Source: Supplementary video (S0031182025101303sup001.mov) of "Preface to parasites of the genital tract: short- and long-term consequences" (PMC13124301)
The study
An introduction to a special issue on parasites of the genital tract, mainly the flagellated protist Trichomonas vaginalis and the blood fluke Schistosoma haematobium. It discusses, among other topics, the use of simple light microscopy to look for them in clinical samples.

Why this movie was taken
It accompanies a still light micrograph (×400) of a cervicovaginal lavage sample from a Malawian woman. The paper identifies in that still a T. vaginalis trophozoite next to an S. haematobium egg with a terminal spine; the egg contains a miracidium (larva) and vitelline fluid inside its eggshell. The movie is a single panel in transmitted light, with no fluorescent marker described; colours are not reporters. The arrows of the still are not seen in the first and last frames. Surrounding material is not identified by the paper. No treatment, frame interval, clock or scale bar is given; the whole field may shift because the slide or camera moves.

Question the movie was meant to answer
What, if anything, can be seen of the activity of the trophozoite and of the egg and its contents in this sample?

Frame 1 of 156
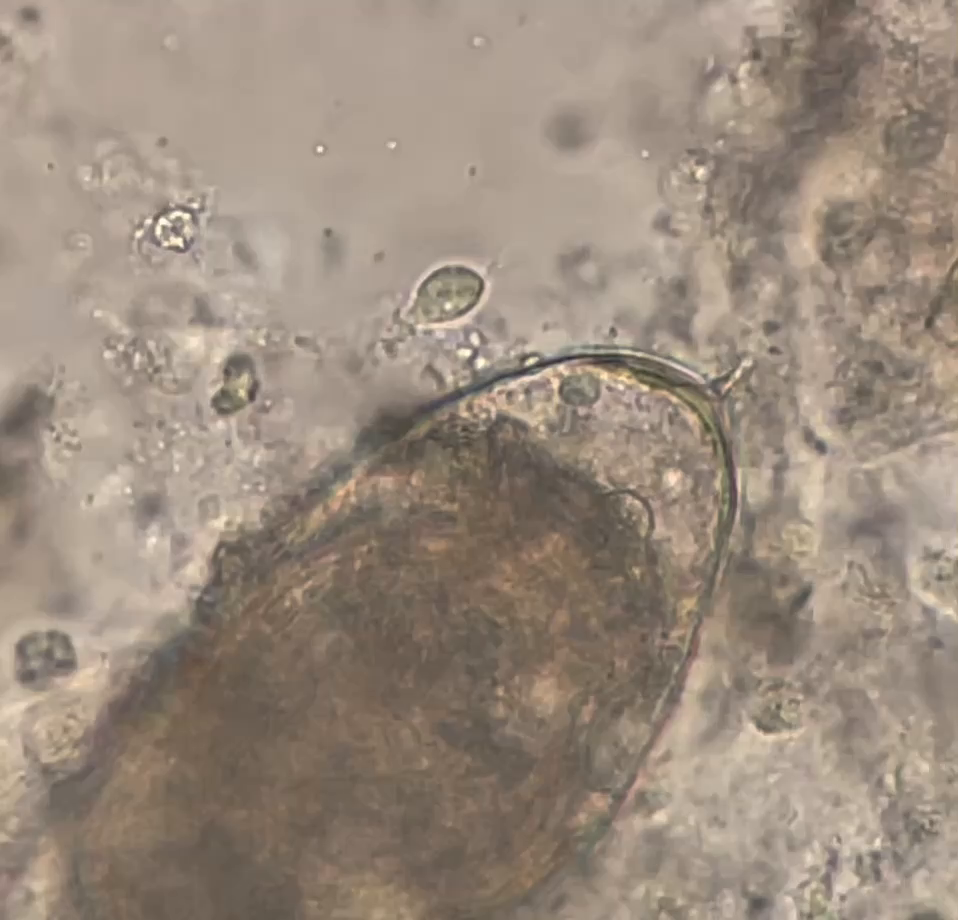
Two parasites of the human genital tract share this lavage sample. The *Schistosoma haematobium* egg is a tanned protein shell that ends in a spine. Inside, a miracidium lies in vitelline fluid; eggs lodged in genital tissue are known to leak antigens through shell pores and provoke granulomas, and a mature larva normally stays enclosed until fresh water triggers hatching. *Trichomonas vaginalis* lives extracellularly on the mucosa, where the trophozoite swims with four anterior flagella and an undulating membrane, and a stiff microtubular axostyle projects from its rear. The movie asks whether either organism shows activity, through swimming or beating in the trophozoite, or through larval movement and stirred fluid in the egg.

At the start, the egg's shell is intact around its spined end, so the larva has not hatched through this part. The dense, brownish body filling most of the egg is probably the miracidium, and it leaves a paler, granular fluid space under the spine that holds a rounded inclusion and a thin-walled vesicle-like outline. The oval cell just outside the shell, tapering at one end with a faint filament at the other, is probably the trophozoite; the taper would fit an axostyle tip and the filament a flagellum. One frame cannot show whether either parasite is alive.

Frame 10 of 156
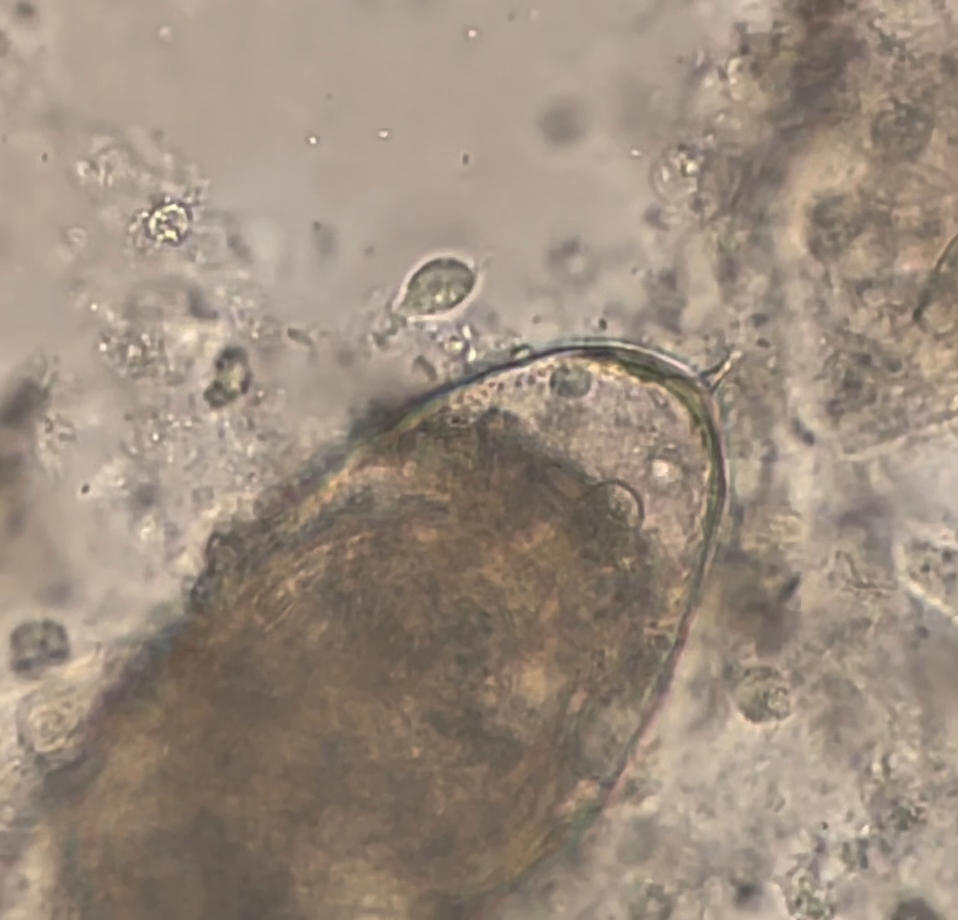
The probable trophozoite beats while its body stays put beside the eggshell, so it is very likely alive. A filament at the pole opposite the taper first points away from the egg, then drops out of view, lies low on the egg's side at frame 4, swings away from the egg one frame later and vanishes again; the same sequence repeats at frames 8 to 10. The shell stays sharp until the very end, so focus cannot explain this. In *T. vaginalis*, four anterior flagella arise together at this pole, and dynein bends each one by sliding its microtubules; whether one or several are seen here is unclear. The stroke produces no swimming: the taper stays next to the same clump of debris. A living cell can stop travelling by adhering, by snagging, or as it cools and weakens outside the host.

Inside the egg, the dense body neither contracts nor turns, and the rounded inclusion keeps its position in the fluid space under the spine. The vesicle-like outline shows a fuller arc, probably from focus. The miracidium may be quiescent, immature or dead; the intact shell fits any of these.

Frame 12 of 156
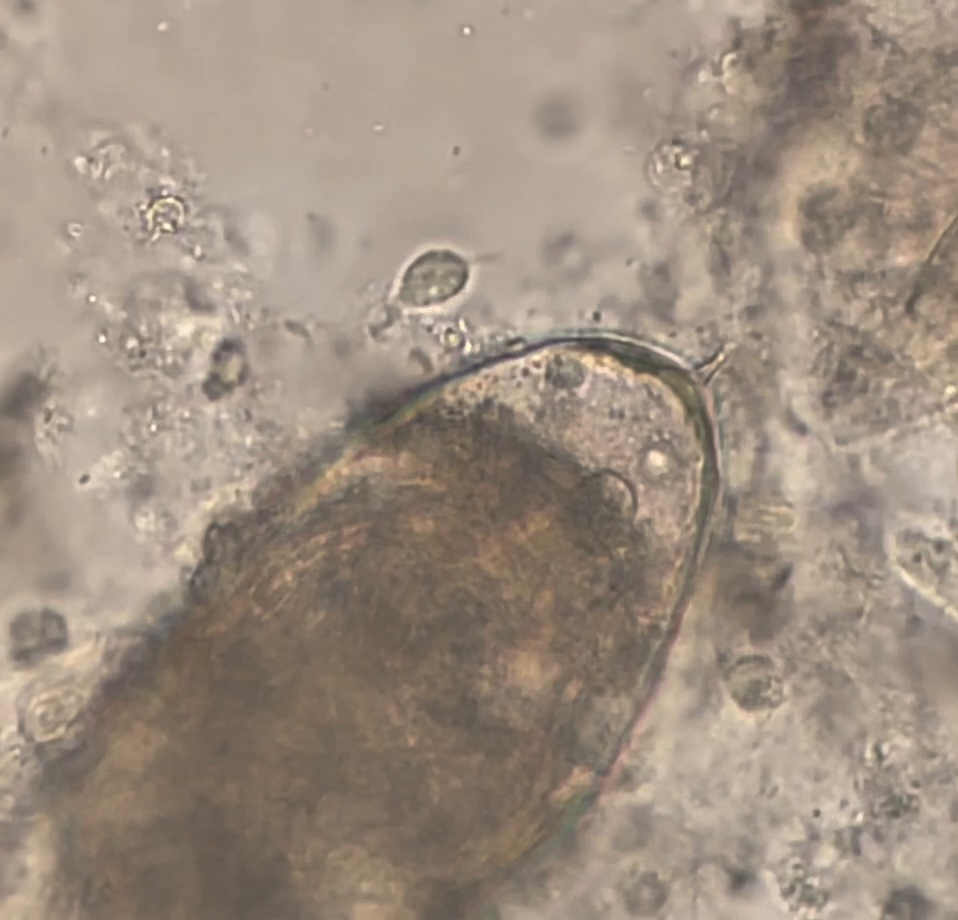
The probable trophozoite begins another flagellar stroke while its body stays put. The filament fades from its raised position, is lost for one frame with only a dark point left at the pole, then lies low and straight on the egg's side at frame 12, four frames after the last time it lay there. That regular return is what a periodic beat would give, and the dark point is probably the base of the flagella seen while they bend out of the focal plane. Focus softens over these frames, but that would not set a four-frame rhythm. The beat does not propel the cell: it moves only with the field, its tapered end still beside the debris, where it could be tethered.

The miracidium shows no activity. The dense body, rounded inclusion and vesicle-like outline keep their arrangement, and the refractile droplet under the spine brightens without moving, as focus would explain.

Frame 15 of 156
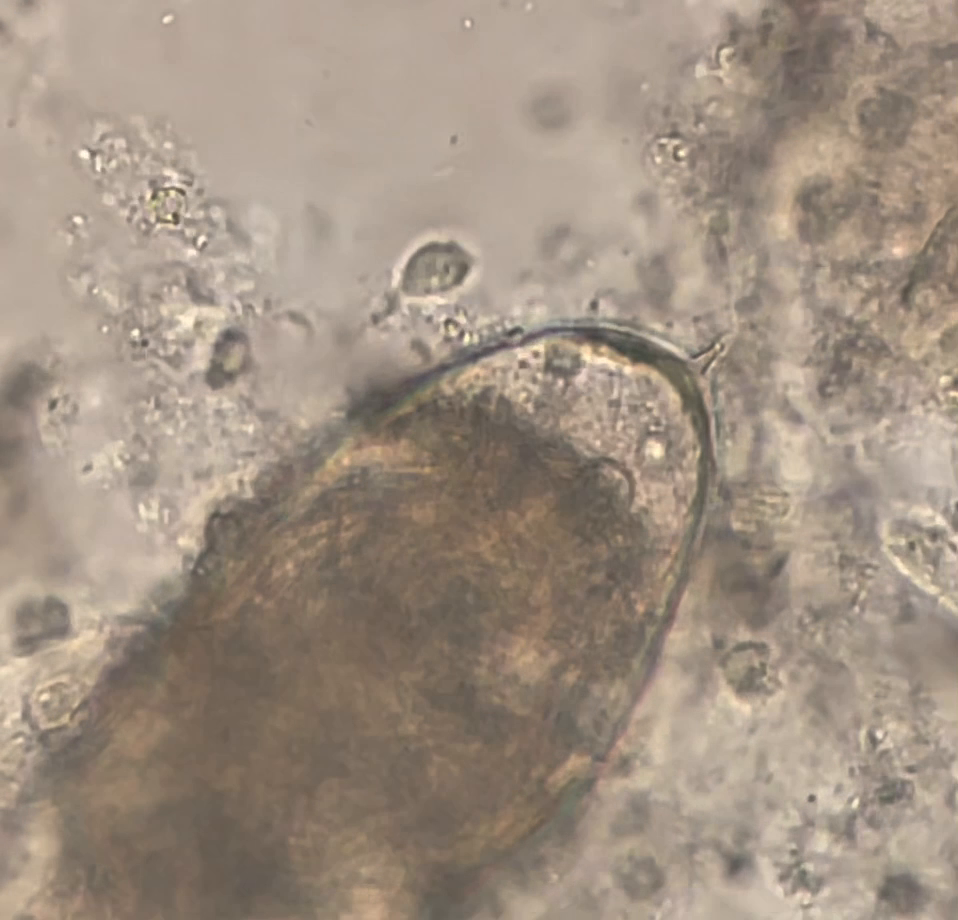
The probable trophozoite completes a third stroke in step with the earlier ones. Its filament swings from nearly straight out to tilted away from the egg in one frame, with a small hook at its tip, then drops out of view for two frames. Refocusing could hide a filament but would not re-aim it in the same order every four frames, so a flagellum sweeping across the pole and out of the focal plane is the better explanation. The stroke needs ATP for dynein, which *T. vaginalis* makes by glycolysis and in its hydrogenosomes, without mitochondrial respiration. The cell still travels only with the drifting field, its taper next to the same debris, so it is probably tethered there or beating too weakly to swim. Its flagellar end looks more pointed while the filament is unresolved, which could be the bent flagella lying over the pole, slight rocking, or focus.

The egg stays inactive: the dense body, inclusion and droplet keep their spacing to the spine, giving no sign of larval contraction.

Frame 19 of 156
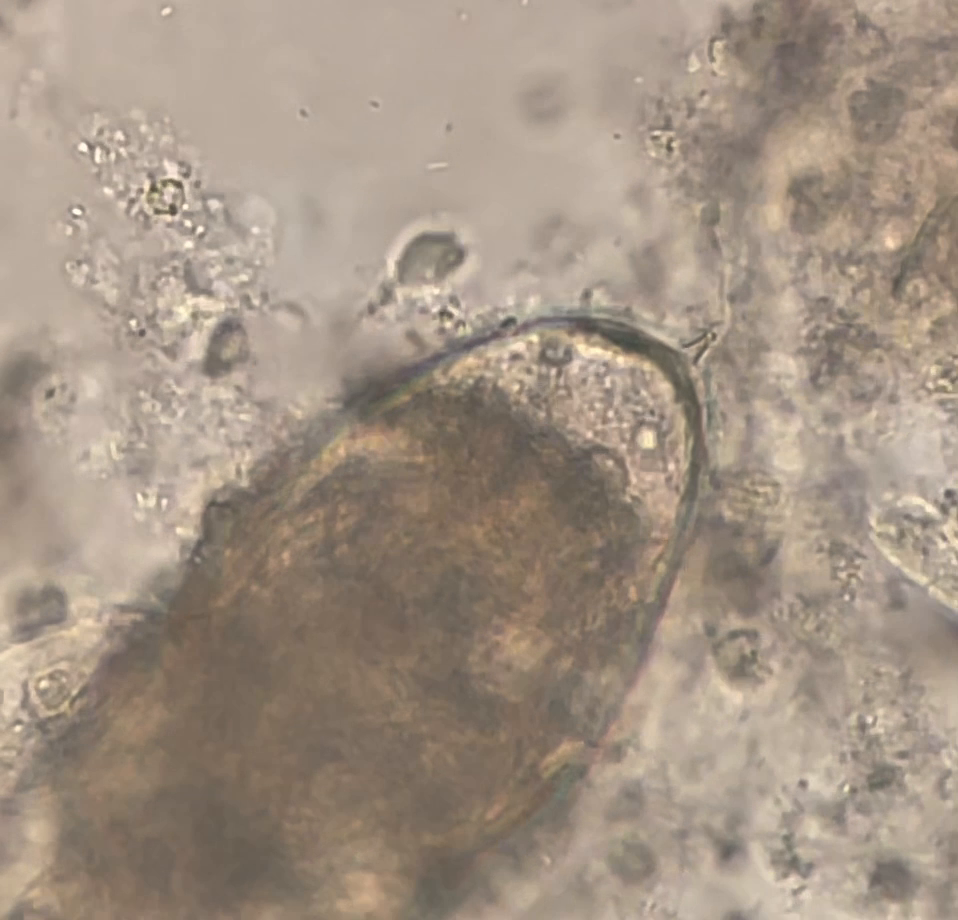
The probable trophozoite makes its next stroke on the same rhythm, although the image blurs around it. The filament lies low on the egg's side at frame 16, tilts away from the egg with a hooked tip at 17, and is unresolved at 18 and 19. The cell darkens, its bright rim widens, and in the last step its flagellar end turns from pointed to blunt and notched. Focus is drifting steadily across the whole field, so much of this is defocus; the notch, which appears at the phase when the flagella are out of view, may also be the bent flagella seen against the pole or a small rocking of this wall-less, pliable cell. The tapered end stays by the same debris and the cell is not swimming.

The miracidium still shows no movement. The dense body, rounded inclusion and droplet keep their spacing within the intact shell. The grains in the fluid space sharpen and the vesicle-like arc softens, as a focus change would produce.

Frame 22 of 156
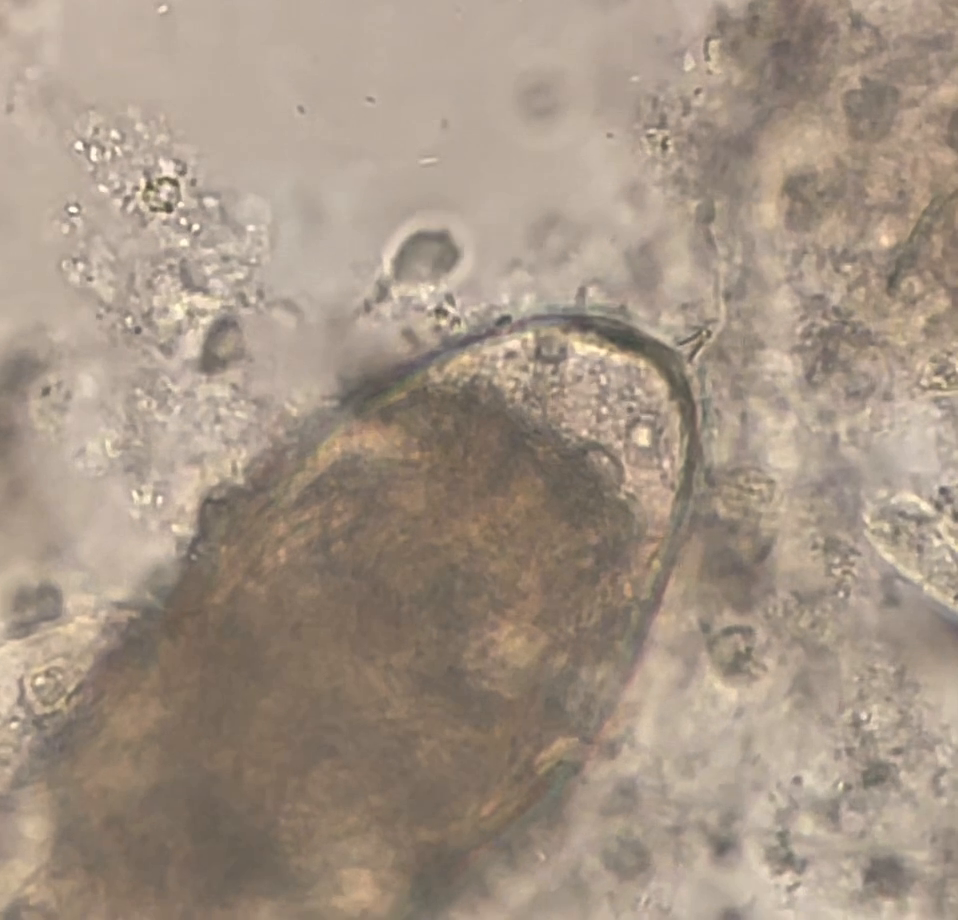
The probable trophozoite keeps beating at its anchored place. The filament is again low on the egg's side at frame 20, tilts faintly away from the egg at 21 and is lost at 22, so the four-frame rhythm has held for five successive strokes. The notch at the flagellar end gives way to a dark, pointed end while the filament is out, then to a blunt outline when it disappears. The bright rim is broad all round because the cell is well out of focus, so the body outline cannot be used as evidence of flexing; the repeated re-aiming of the filament can. The cell travels only with the field and is still not swimming.

The egg remains inactive. The dense body, droplet and inclusion keep their spacing, and the vesicle-like arc looks fuller again without moving, which weakens any reading of its earlier fading as larval activity.

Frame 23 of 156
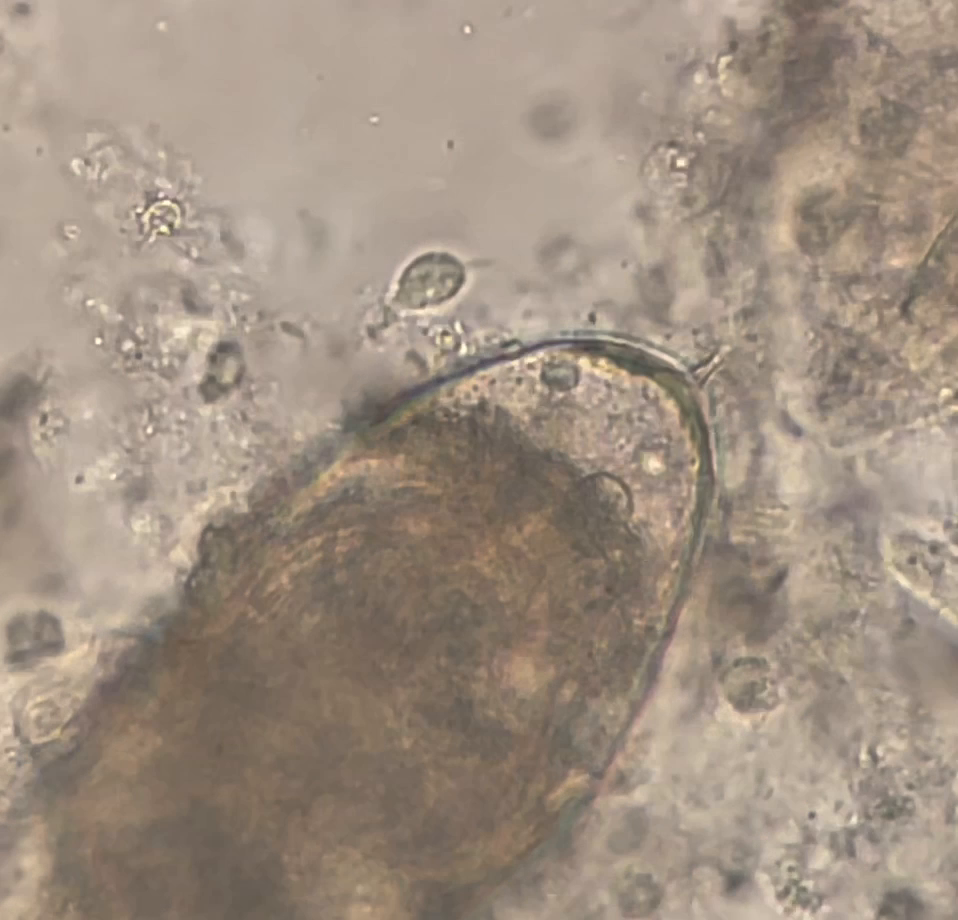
The focal plane jumps over this step, and that shows how both parasites are built. The probable trophozoite is now a crisp oval with a granular interior. In *T. vaginalis* such granules are often hydrogenosomes, though they cannot be identified here. A short filament lies low on the egg's side of the pole opposite the taper, the position from which each earlier stroke began. Because the field shifts and sharpens abruptly, this one step cannot time the beat, but the filament's place fits the start of another. The blunt body and broad rim of the previous frame now look largely like defocus. The taper is still beside the same debris.

Inside the egg, the rounded inclusion has a clear boundary and the vesicle-like outline a continuous thin wall, so both are probably real bodies, perhaps vitelline remnants. They keep their spacing to the droplet and spine, giving no sign of larval movement.

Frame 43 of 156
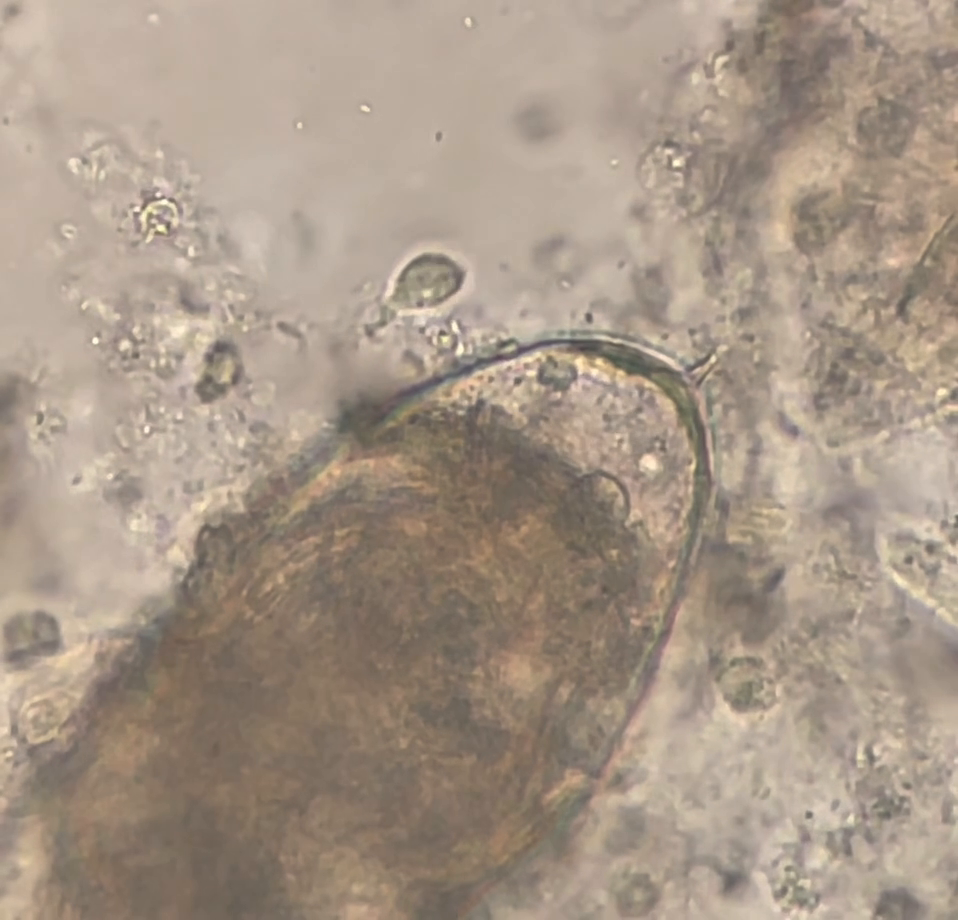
The probable trophozoite beats repeatedly, held in place, as loose particles in the clear fluid creep a little away from the eggshell. At least five strokes begin with the filament low on the egg's side (frames 26, 29, 32, 38 and 42) and move it away from the egg before it is lost. In the clearest, frames 33 to 36, it steepens step by step by about 20 degrees while the shell stays sharp, and a dark speck lies just beyond its visible end. The taper runs as a thin stalk into the same debris and the body stays fixed against the egg, which strengthens the tethering reading; the stalk could be an axostyle tip, a stretched bit of surface or adhering debris. Changes of the body between oval and teardrop may be rocking with the beat or focus.

Within the egg, the fine granules of the fluid space jiggle and change neighbours, without net flow, as Brownian motion would give. The dense body, inclusion, vesicle-like outline and droplet stay fixed, so the miracidium shows no contraction.

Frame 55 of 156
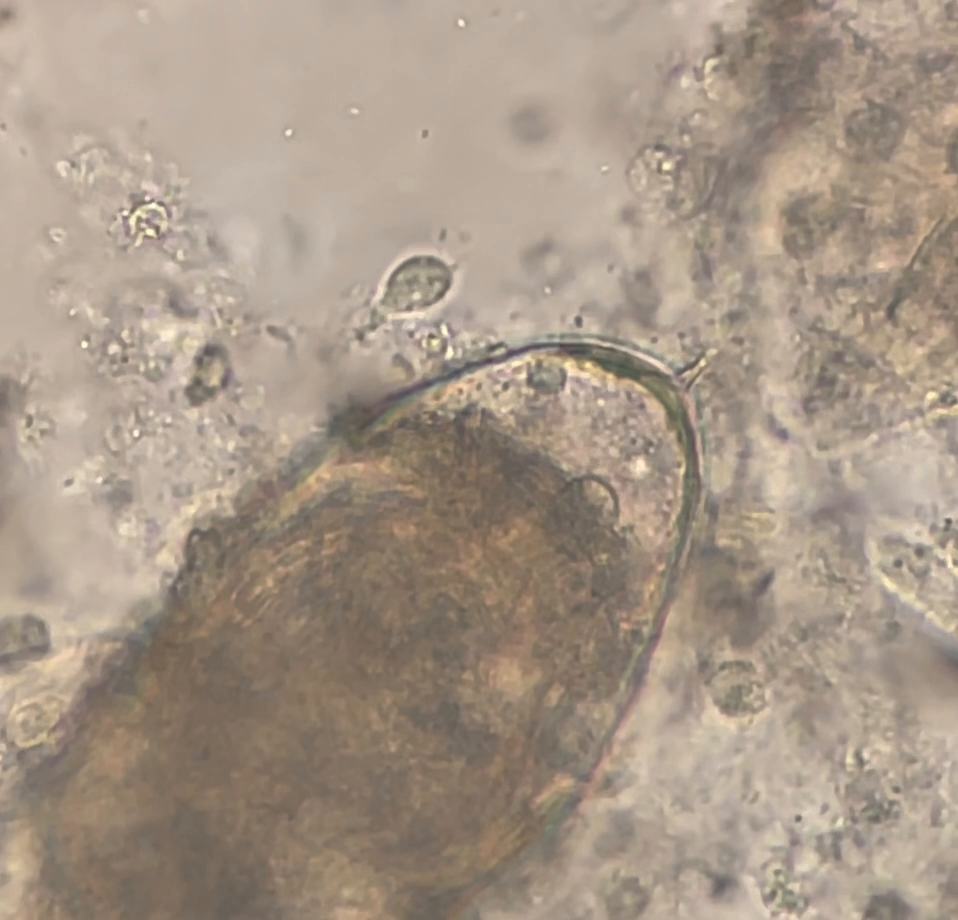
The probable trophozoite sweeps a flagellum across its free pole in one drawn-out stroke, and the stroke appears to move a particle. From frames 49 to 54 the filament starts low on the egg's side and steepens in even steps until it stands nearly upright, about 75 degrees on, then shortens to a stub. A dark speck near its end travels with it, so it is probably attached to the flagellum or part of it. A second particle, probably one that had lain just off the pole on the egg's side, turns up beside the filament, is carried outward and is left over the cell's far flank. Particles farther out barely move over the same frames, so flagellar stirring explains this better than a general current. The taper remains beside the same debris, and the cell does not swim.

Within the intact shell, fine granules keep jiggling in the vitelline space without streaming, while the dense body, droplet and inclusion keep their spacing, so the miracidium shows no contraction.

